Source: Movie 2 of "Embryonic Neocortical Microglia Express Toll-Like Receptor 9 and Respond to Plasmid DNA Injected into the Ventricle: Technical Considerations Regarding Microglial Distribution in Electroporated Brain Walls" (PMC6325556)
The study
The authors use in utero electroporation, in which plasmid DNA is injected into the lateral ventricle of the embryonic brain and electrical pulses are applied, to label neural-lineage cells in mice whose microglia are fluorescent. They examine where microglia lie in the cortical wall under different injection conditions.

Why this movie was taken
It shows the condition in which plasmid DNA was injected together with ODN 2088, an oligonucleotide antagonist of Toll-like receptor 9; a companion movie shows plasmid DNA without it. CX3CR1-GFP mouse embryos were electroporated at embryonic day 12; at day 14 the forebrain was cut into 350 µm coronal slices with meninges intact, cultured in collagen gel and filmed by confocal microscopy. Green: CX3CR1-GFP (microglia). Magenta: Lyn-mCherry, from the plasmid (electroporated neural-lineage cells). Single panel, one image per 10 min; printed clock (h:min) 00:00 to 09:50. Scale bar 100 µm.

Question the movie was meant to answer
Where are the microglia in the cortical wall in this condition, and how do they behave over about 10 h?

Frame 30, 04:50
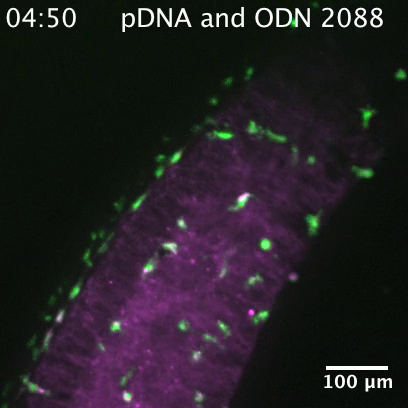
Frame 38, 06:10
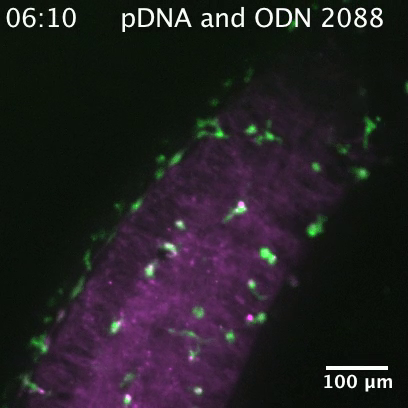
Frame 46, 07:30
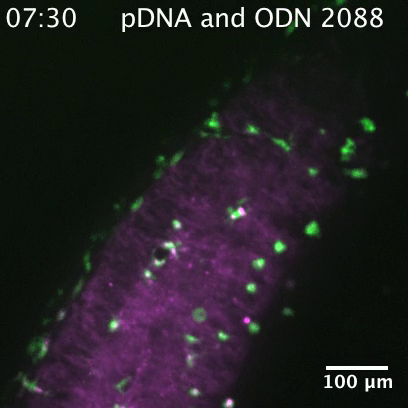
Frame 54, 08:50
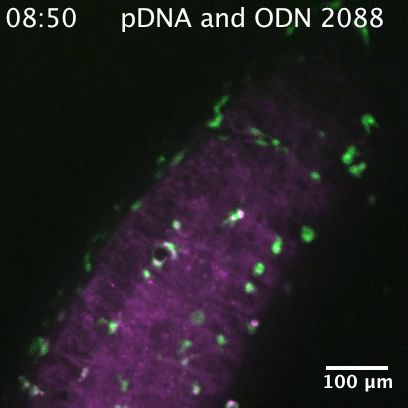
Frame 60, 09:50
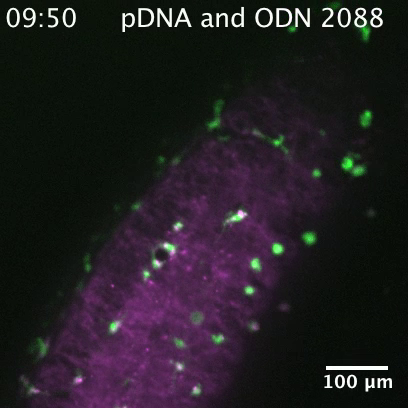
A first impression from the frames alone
Faint GFP-positive bodies appear and move on the ventricular side of the wall, outside the visible tissue. Frames: a dim GFP body lies just off the ventricular edge at 07:30 and is roughly 50 µm farther from the wall at 07:50-08:00, if it is the same object. A second, greyish body carrying both signals appears off the upper ventricular edge at about 08:40 and shifts by roughly 30 µm by 09:30-09:50. Neither is in the notes. Knowledge: macrophages are present in embryonic ventricles and have been proposed to enter the wall from there. Inference: they could be intraventricular macrophages, microglia leaving the wall, or dying cells shed into the lumen. If microglia cross this surface, in-wall counts near the ventricle would miss them, which bears on the dispersal result. Passive floating and cells on out-of-focus tissue are strong alternatives.

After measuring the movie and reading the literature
Loose microglia-like cells beside the embryonic brain wall
Two small cell-sized bodies really do appear and shift on the fluid side of one cultured embryonic brain slice, but nothing here shows that they left the wall or how they move, and immune cells in this space were already known and left out of the authors' counts.

What could not be tested comes first. There is no z-stack, marker, death dye or untreated movie, so identity, depth, viability and origin of these bodies are unknown. The one mechanism test available, shared passive drift, came out mostly against drift.

The observation itself holds for both bodies, in one slice. Body A appears at frame 44 about 27 µm off the wall, brightens, and wanders in steps of 13-41 µm, with reversals, to about 102 µm at frame 51. Body B is tracked from frame 49, while A is still visible, and moves about 41 µm. The tissue shifts at most 0.3 px per frame and a fixed spot stays put. Three attached microglia move 2-4 µm per step, with a maximum of 10.9 µm, so A clearly outpaces them but B's largest steps do not.

Most likely these are CX3CR1-positive cells, loose or weakly attached on the ventricular side, passing through a thin focal plane. I put this at about 60%, without a claim about how they move. I first read the movement as passive, because B and the mCherry body dropped together near the end. Checked step by step, they share 1 of 11 steps, and A moves while the mCherry body is still (r -0.14 over 7 steps). A's frequent reversals also fit neither a steady current nor directed migration. Crawling is thus open. Exit from the wall was seen in 0 of 2 bodies: wall cells near A persist, and a faint spot under an edge cell at frame 44 leaves B's origin unresolved. The blurring edge keeps a tilted face possible.

Movie 1, without the TLR9 antagonist, gives a partial repeat: one GFP cell comes off the visible edge and fades over frames 39-44, moving about 21 µm. No body as far out as A was seen by eye. One slice per condition cannot show a treatment difference.

The source paper reports infiltration into the lumen and shows a luminal clump in Fig. 1C. It excludes fully luminal somata from its counts and repeats this to reviewers. The counting concern is therefore declared. All eight figures were viewed, including Fig. 6; none shows these moving bodies. The nearest paper, PMC11457502, reports that intraventricular macrophages easily detach from the surface in prepared tissue. PMC7758622 filmed crossing at E11.

Verdict: real, cause untested, a minor case of a known kind. What is new is only the live positions of two unidentified bodies.

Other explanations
(1) Microglia actively leaving the wall and crawling outward: about 20%. For: A's net outward path; A moves while the mCherry body nearby is still; macrophages were filmed crossing into the ventricle in E11 slices. Against: 0 of 2 exits seen; the nearest wall cells around A's first position persist over frames 38-49; A is first seen already off the edge and dim; A reverses often. For B, the faint spot beneath an edge cell at frame 44 leaves an origin from that cell open.
(2) Cells on a tilted or out-of-plane apical face: about 10%. For: the edge glow widens. Against: A ends at about 102 µm, beyond most of the glow; not a z measurement.
(3) Dying cells or shed debris: about 10%; more plausible for B (grey) and for the mCherry body. Against for A: bright GFP and shape change; no death dye.
(4) Repeated frames, whole-field drift, dirt: excluded.

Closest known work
Nearest: PMC11457502 (opened in passages): E13.5 Cx3cr1-gfp; in vivo, nearly all intraventricular macrophages adhere to the ventricular surface and do not float, and they detach or mislocate on injection, sectioning or free-slice handling. Same: GFP cells off the ventricular surface in prepared tissue. Differs: no live E14 slice, plasmid or ODN 2088. PMC6325556 (opened, source): luminal microglia reported and excluded from counts. PMC7758622 (opened in passages): time-lapse of macrophages crossing into the ventricle in E11 slices; differs in age, and crossing was seen directly. PMC7298827 (search opening only): IL-17A in the ventricle alters microglial location. Left as new: only the live positions of two unidentified bodies in one E14 slice.

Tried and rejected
Withdrawn: 'mostly passive displacement', which rested on one shared step; the step-by-step test went against it. Withdrawn: 'detachment' as a seen event in Movie 2. Narrowed: 'same event in Movie 1' to one edge cell moving about 21 µm. First track of A was on noise, redone. mCherry-body track in a check used wrong coordinates; checks replace it. A check printed nothing. Lumen detectors were not used for counts: the first misses A at frames 45-48, the second picks up edge cells and lettering. Colour of dim bodies rejected as evidence of mCherry. A and B as one object rejected (both visible at frames 49-51). Drift, repeated frames, dirt rejected.

